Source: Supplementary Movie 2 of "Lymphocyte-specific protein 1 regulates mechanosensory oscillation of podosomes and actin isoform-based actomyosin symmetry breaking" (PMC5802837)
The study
The authors deplete or overexpress LSP1 (lymphocyte-specific protein 1) in primary macrophages, differentiated in culture from human blood monocytes, and examine cell shape and movement, actomyosin, and podosomes. Podosomes are adhesion structures at the cell cortex with an F-actin-rich core surrounded by a ring of adhesion plaque proteins.

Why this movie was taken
It is the control for the LSP1 knockdown movies. The cells received control siRNA (targeting firefly luciferase) and, 72 h later, were transfected with Lifeact-TagRFP, shown in grey scale, which labels F-actin. They were seeded on glass-bottom dishes and filmed the next day, at 37 °C, on a spinning disk confocal microscope. There is one panel and one channel; brighter means more Lifeact signal. Frames are 60 s apart for 1 h, with a printed clock at top right (hours:minutes:seconds). Scale bar 10 µm.

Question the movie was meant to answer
In macrophages treated with control siRNA, how do podosomes, groups of podosomes and the cells themselves behave over one hour?

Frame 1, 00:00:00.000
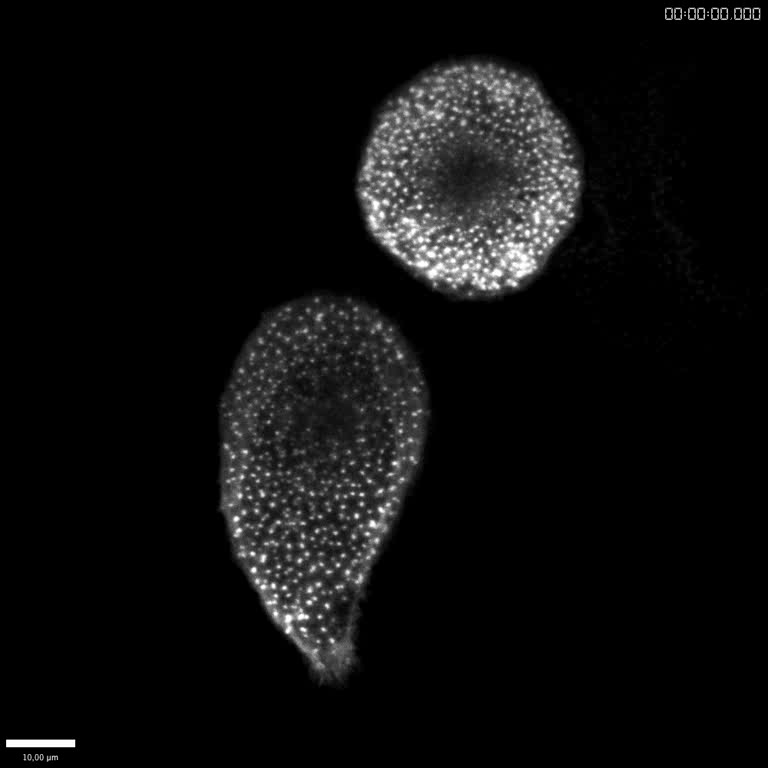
Two primary human macrophages are gripping the glass through hundreds of podosomes, each seen here as a dot because Lifeact marks its F-actin core; the surrounding plaque ring is unlabelled. From other work, Arp2/3-driven polymerisation builds each core and pushes it against the substrate, while actin filaments that radiate from the core and link it to neighbouring podosomes carry myosin IIA (shown in dendritic cells, PMC5062568). Single podosomes last about 2–12 minutes (PMC3325968), so a lasting field needs constant assembly, fission, fusion and dissolution. LSP1 is known to bind actin and to influence local actomyosin contractility; because these cells received control siRNA, they should retain it and set the baseline for the knockdown.

The two cells start in different states. The upper one is round, about 34 µm across and without an obvious front or rear. Its podosomes are packed about equally all round the margin, but those along the broad side that includes the face toward its neighbour are brightest, so their cores probably hold more F-actin; they fade toward the centre, probably beneath the nucleus. The lower cell is polarised, about 58 µm long, with a broad end lying roughly 7 µm from its neighbour, evenly spaced podosomes, and a narrow tip holding fibrous rather than dotted actin, probably a contractile trailing edge. Its brightest cores lie in the tapering half and along the flanks. The difference in overall brightness between the cells may just reflect Lifeact expression. Direction of travel and turnover cannot be read from one frame.

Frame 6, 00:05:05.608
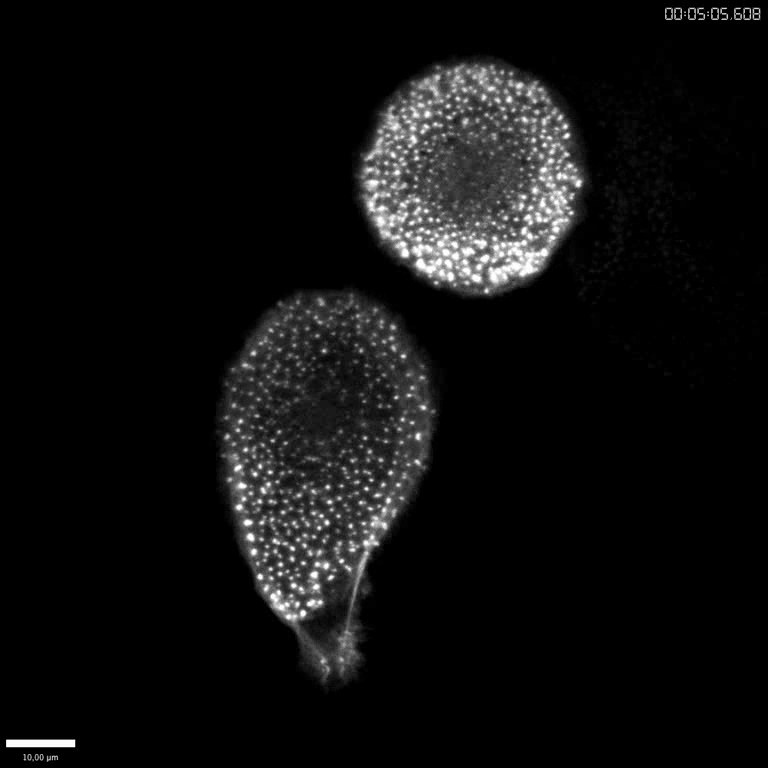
The polarised macrophage is clearing podosomes from its rear while the tail tip stays attached. Within the first minute or two the cores nearest the tip disappear, and the podosome field now ends several micrometres short of it, with a cluster of bright cores at its rear corner. Thin actin cables line both sides of the emptied tail, the longer running up the concave flank. Such cables typically carry myosin II, so they are probably under tension, pulling the cell body against an anchor that has not yet let go. Core disassembly and inward displacement could both clear the tail; one-minute sampling cannot separate them. The broad end barely advances, so rear remodelling is outpacing forward movement, though the polarity does suggest travel toward that end.

The round macrophage holds its outline. Cores along its neighbour-facing margin look larger, perhaps through growth or fusion, but its central signal flickers between frames, so a focus shift could contribute.

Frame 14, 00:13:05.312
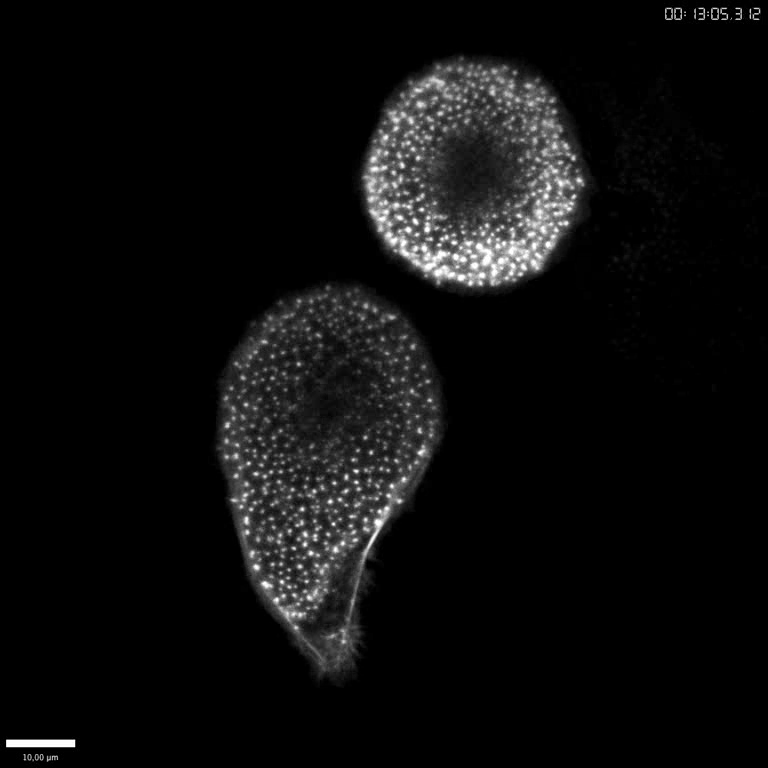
The polarised macrophage is building up contractile actin along its concave flank while its rear stays anchored. The cable there thickens and brightens, most strongly from about 10 minutes, and its brightest stretch now sits where the tail joins the cell body, as the flank bows further inward. That fits bundling of filaments under myosin II tension, although myosin is not labelled. The tip stays in place with short spikes, probably filopodia or retraction fibres, while the broad end gains little more than 0.5 µm. The cell is probably loading tension rather than translocating.

Clearing of the tail is not one-way: cores reappear toward the tip around 9–10 minutes, just as the cable starts to brighten, then the field withdraws again from about 11–13 minutes, leaving a podosome-poor strip beside the cable. A strong cable and new cores can therefore coexist for a minute or two before the cores go. The large cores at the rear corner have given way to smaller, more even ones, through dissolution or fission.

The round macrophage keeps its outline and its brightest podosomes on the neighbour's side. Its centre alternately darkens and brightens, so I would not read its apparent core-size changes as growth or fusion.

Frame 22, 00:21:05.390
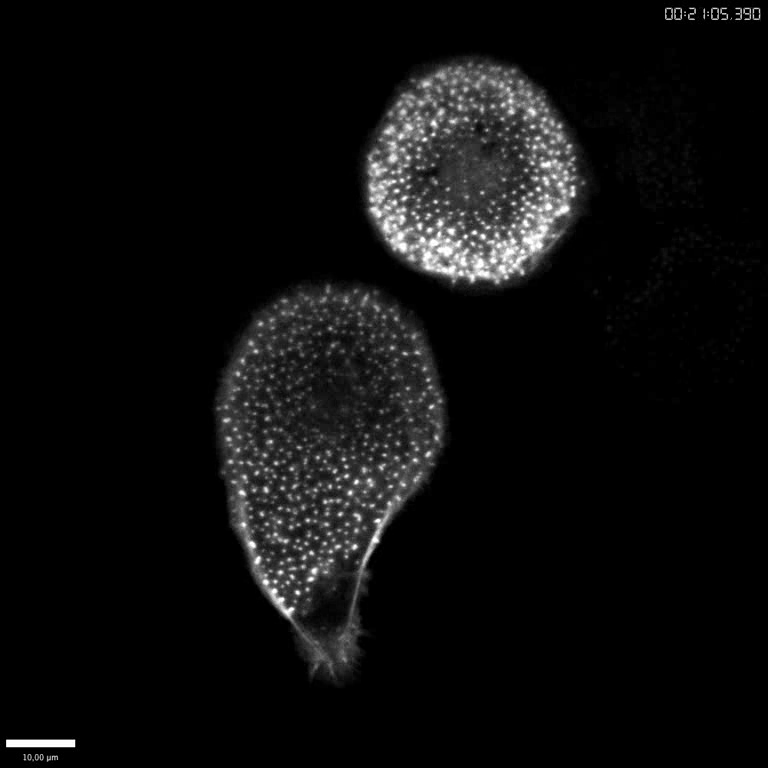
The polarised macrophage is loading contractile actin on both sides of its tail while still failing to release it. The concave-flank cable dims within the first few minutes but persists, then brightens again to its strongest yet at 20–21 minutes; over the same minutes the opposite flank carries a bright actin band with cores lined up along it. Load is probably now shared between two myosin-bearing bundles converging on the same spiky anchor. Podosomes reach back to the upper cable around 16 minutes and stay until about 19, then disappear as the cable brightens, leaving a broader cleared pocket across the tail base. Core spacing ahead of the pocket stays near 1.2 µm, so the loss is confined to the tail. The broad end does not measurably advance, so tension is still not becoming travel.

The round macrophage stays in place, but at 20–21 minutes fine actin fibres appear along one side of its brightest margin, where the cores sit slightly inward. This may be a small local retraction. The dark central spots could be vesicles excluding Lifeact.

Beside it, a third macrophage is just detectable by very faint cores, probably because it expresses little Lifeact. Its elongated podosome field narrows to a neck and parts by about 21 minutes into two groups, so a whole group of podosomes can split within minutes.

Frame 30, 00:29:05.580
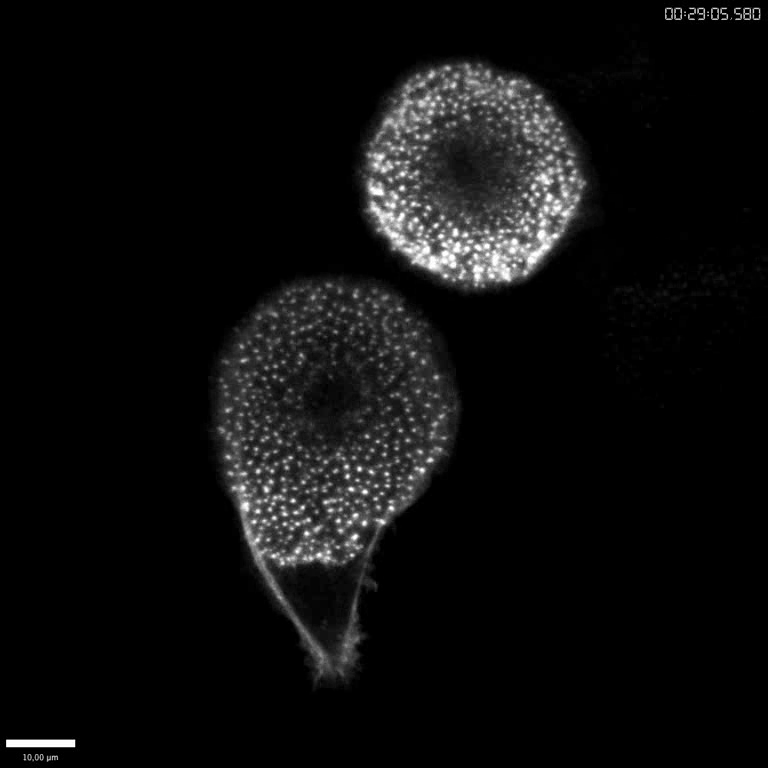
The polarised macrophage is withdrawing its podosome field from the whole tail and gathering it into the body, leaving the tail slung between two actin cables. Most of the change is abrupt: between 21 and 22 minutes the cores along the convex flank vanish over about 5 µm while the actin there becomes a continuous, very bright cable, the strongest so far on that flank. The retreat reaches about 7 µm by 25 minutes as the cable slowly dims. Core actin may have been rebundled into the cable, or myosin-driven contraction may have dissolved or pulled in the cores; one-minute sampling cannot separate these. The boundary then holds, while from 26 minutes small bright cores crowd along it into a nearly straight edge, through inward sweeping, fission or new assembly. The emptied membrane has probably lost its close grip on the glass, with load passing to the cables and the tip. The tip has still not released. Meanwhile the body broadens by about 2 µm on the concave side but gains only about 1 µm at its broad end, so it is rounding up more than travelling.

In the round macrophage, the fine marginal fibres are gone and cores again reach that edge, so any local retraction was brief. In the faint third cell, the two podosome groups draw apart: the rear one shrinks while the front one keeps a curved band of cores, as if the cell is giving up one adhesion zone and keeping the other.

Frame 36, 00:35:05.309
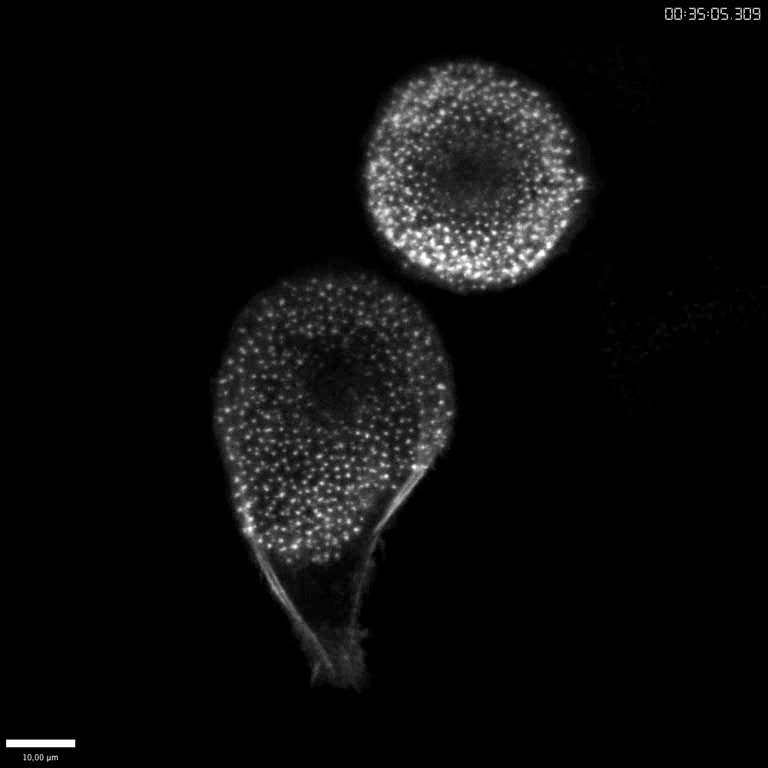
The polarised macrophage is shifting its contractile actin back to the concave flank, this time higher up, where the tail meets the body. From about 32 minutes the actin there thickens into a bright bundle roughly 10 µm long, and a narrow strip beside it loses its podosomes. Core actin may be feeding the bundle, or its tension may be displacing or dissolving nearby cores; Lifeact alone cannot tell. On the convex flank, the cable resolves into at least two strands.

The straight crowded edge was transient. Cores extend toward the tip along the convex flank around 31–33 minutes, then withdraw into a rounded boundary with more separate cores, so the field edge is a moving balance rather than a fixed fence. The tip remains attached, and its spikes give way to a broader, diffuse actin patch, possibly respreading. The broad end gains at most 1 µm, but with the cell's widening this leaves only a few micrometres between it and the round neighbour.

The round macrophage stays put. On its outer side, away from the polarised cell, the cores draw slightly inward to a point, while a dim actin-containing margin with few cores extends 2 µm or more beyond them. The membrane there has not pulled back, so this is probably a thin spreading margin rather than a retracting one.

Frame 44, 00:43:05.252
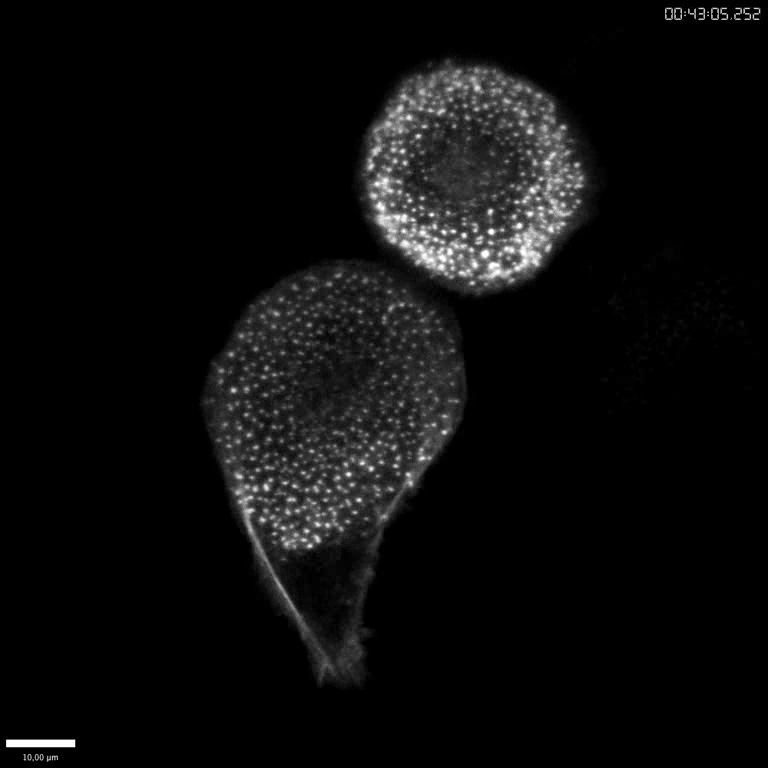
The polarised macrophage is spreading its body on three sides, up against its neighbour, while contractile actin on the concave flank weakens. From about 38 minutes a dim actin-containing margin with few cores extends beyond the podosome field at the concave shoulder, and the body then widens by roughly 3 µm overall. The broad end gains 1 to 1.5 µm, mostly by 39–40 minutes, and by then the dim edges of the two macrophages meet as closely as the blur can resolve. The front then stops, so contact with the neighbour may be limiting it, although true membrane contact cannot be shown here. Protrusion apparently comes first, probably by Arp2/3-driven branched actin, with cores populating the new margin sparsely by 43 minutes. The concave bundle fades over the same minutes and cores return beside it, consistent with eased local tension allowing spreading, though cause and effect could run the other way.

Load may now fall mainly on the convex cable, whose strands have merged into one tight line. Cores briefly extend along that flank around 38–39 minutes, then withdraw into a bright cluster at the field edge. The tip still holds, so the cell is stretching rather than translocating.

The round macrophage stays put and does not yield to the approaching front. Its dim, core-poor outer margin persists, with the edge holding its position.

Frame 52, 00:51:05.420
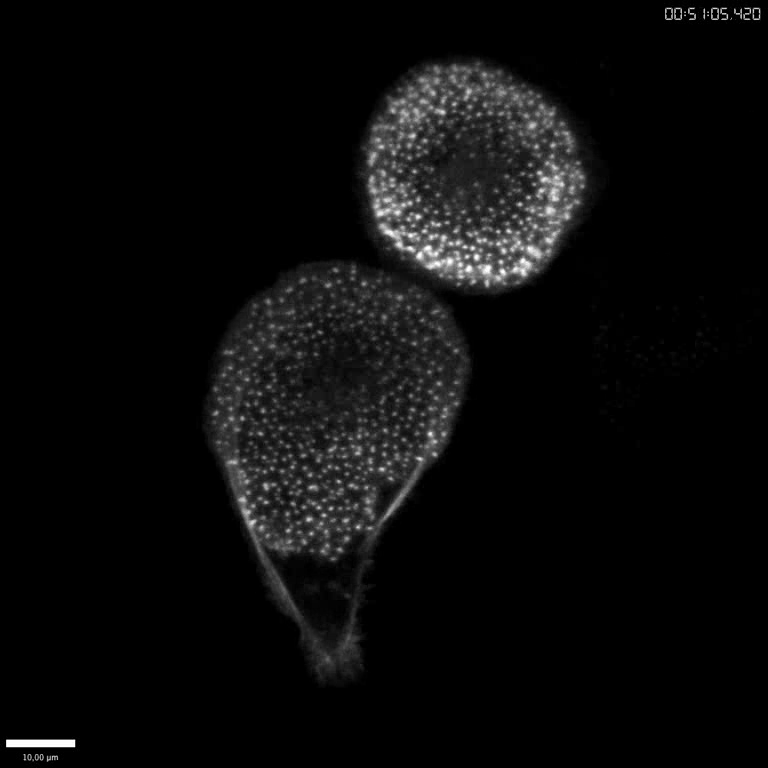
The polarised macrophage is repeatedly clearing and refilling a small patch of podosomes on its concave flank. By 44 minutes the cable there brightens modestly and cores vanish beside it, leaving a dark pocket. Around 46 minutes small, dim cores refill the pocket as the cable weakens, and they reach the flank by 47–48. At about 49 minutes a smaller pocket opens beside a broad, diffuse band of actin, which condenses by 50–51 into a sharp line roughly 8 µm long. In this second round core loss is visible before the tight cable, so the cable may gather actin from lost cores as easily as cause their loss; a myosin-driven contraction behind both is also possible. The quick refilling by small cores suggests new assembly, though fission could contribute.

The convex cable splits into strands around 47–48 minutes and ends dimmer, while the bright cluster at the field's rear gives way to more even cores. The tip holds, and the broad end stays against its neighbour without advancing, so spreading has stalled.

The round macrophage maintains its podosome field and position, with the brightest cores still on the neighbour's side.

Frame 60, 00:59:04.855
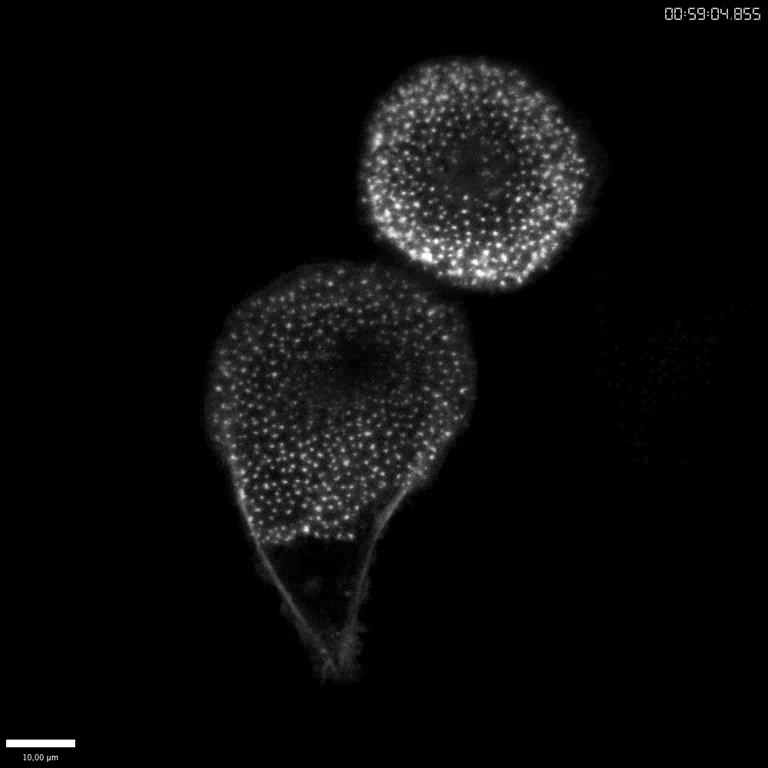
The polarised macrophage refills the cleared patch on its concave flank, then draws the rear of its podosome field forward again. Cores reach back to the cable by about 54 minutes while that cable is still bright, and only afterwards, by 55–57 minutes, does it fade. Podosomes can therefore reassemble beside a standing cable, so falling tension is not clearly what lets them return. The convex cable brightens briefly around 54–55 minutes. From about 56 minutes the rounded rear boundary flattens, and it ends roughly 2 µm further from the tip, with cores lined up along it and a new core-free corner beside the concave cable. Dissolution of the rearmost cores or inward pulling could each do this.

At the concave shoulder a dim margin with few cores spreads outside the upper cable, so protrusion and contraction are running side by side. The broad end draws back about 1 µm between roughly 52 and 56 minutes and regains it by 59, a small retraction and re-extension at the face toward the neighbour. The tip's diffuse actin narrows around the converging cables and dims, perhaps a shrinking anchor, but it still holds.

The round macrophage keeps its podosome field in place, and the dim, core-poor margin on its outer side has edged outward by about 1 µm. Both cells have remodelled podosomes continuously, and neither has left its place.

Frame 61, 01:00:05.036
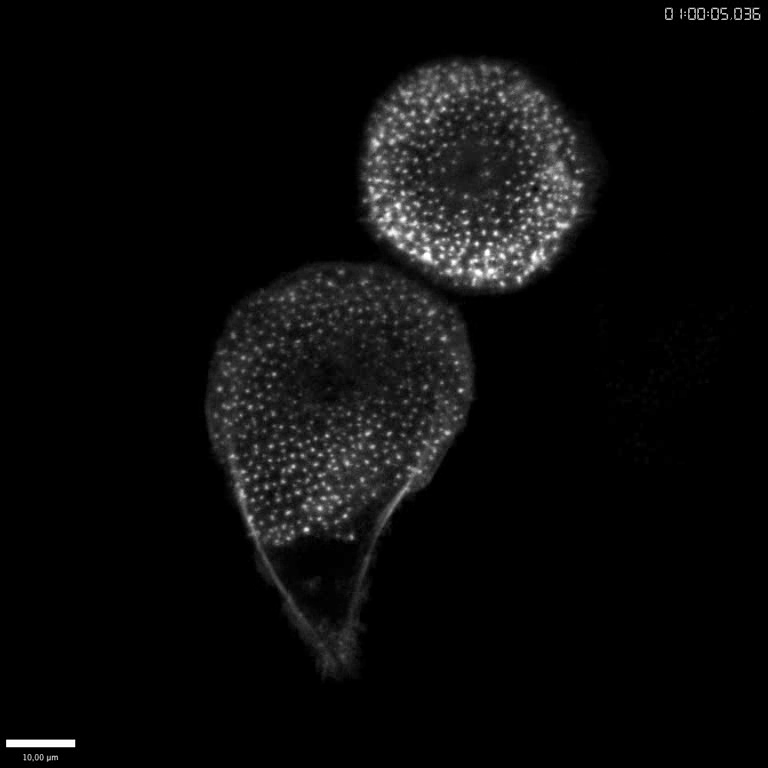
The polarised macrophage keeps its tail under apparent tension while trimming the rear of its podosome field. The concave cable stays sharp and slightly brighter, and several cores along the rear edge nearest it fade within this minute, leaving an isolated core at the corner. Local dissolution is probably outpacing assembly there, though one interval cannot separate that from flicker. Just outside the cable's upper end, the shoulder margin remains as a dim, core-poor lobe, so protrusion and contraction still coexist. Elsewhere, many bright cores hold their positions, as expected for structures that last minutes. The tip's spikes blur into a diffuse patch, but it has not released, and the broad end stays beside its neighbour without a clear advance.

The round macrophage stays put, its podosome field intact and still brightest on the neighbour's side. The movie ends with both bright control cells anchored, keeping their podosome fields through local turnover.

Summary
Macrophages hold a surface with podosomes, whose actin cores are continually built and dismantled, while contractile actin cables, probably carrying myosin II, pull between anchored regions. The round macrophage kept a podosome-filled footprint all hour, about equally packed round its margin but brightest on its neighbour's side. The polarised macrophage began with podosomes almost to its tail tip (0 min). It cleared the tail between about 1 and 25 minutes, with brief returns; the sharpest step, at 21–22 minutes, removed cores from the convex flank as a bright cable appeared there. Cable brightening on the concave flank recurred (10–13, 20–22, 33–38 and 50–54 min), moving from the tail toward the body. Over the hour the rear of its podosome field withdrew roughly 15 µm, its footprint grew by about a fifth, its width from about 31 to 40 µm, and its broad end advanced nearly 5 µm, almost all by 40 minutes, when it reached its neighbour. The tip never released, so the cell stretched and redistributed its podosomes rather than translocating.

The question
Largely answered for these cells. Single cores are short-lived: half of the above-chance matches to a core within 0.5 µm are lost in about 3 minutes in the polarised cell and 2 in the round one. Movement and flicker also break matches, so these are lower bounds, compatible with the published 2–12 minutes (PMC3325968). Podosome fields outlast them: the round cell's stays nearly constant, while the polarised cell's retreats from the tail. A very faint third cell shows a group splitting in two by about 21 minutes. The bright cells migrate little: the round one stays put, and the polarised body shifts about 5 µm on a fixed tail. Fission and fusion are not resolved at 60 s intervals. So few cells cannot define the control range. In the two knockdown movies podosome groups fill only part of the cell and shift or split, so splitting alone does not distinguish knockdown from control; LSP1's role needs counts across many cells.

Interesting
First, bright cables on the polarised cell's flanks often accompany local loss of cores (13, 22, 35, 44, 50–51 min). The order varies: at 49 minutes a gap opens before the cable tightens, and at 54 cores return while it is still bright. Contraction may dissolve cores, or lost cores may feed the cable. I am sure of the individual episodes, unsure of a regular alternation or its cause. Image labelled myosin light chain with Lifeact every few seconds, then cut the cable by laser or inhibit myosin.

Second, the polarised cell's front stops as it meets the round cell (39–40 min), and the round cell's brightest cores lie broadly on that side from the start. Contact could halt the front, but the stop could be coincidence, and the brightness bias predates contact and is not aimed exactly at the neighbour. Add a membrane dye and compare many isolated and paired cells.

Third, the faint third cell's podosome field splits, its rear group shrinks and fades by about 40 minutes, and its front group moves roughly 15 µm or more from 20 to 60 minutes. It may be a migrating macrophage abandoning its rear adhesions, though two overlapping cells are possible. Confidence is moderate, because only its brightest cores clear the black level. Raise the contrast of the raw data and track cells across expression levels.

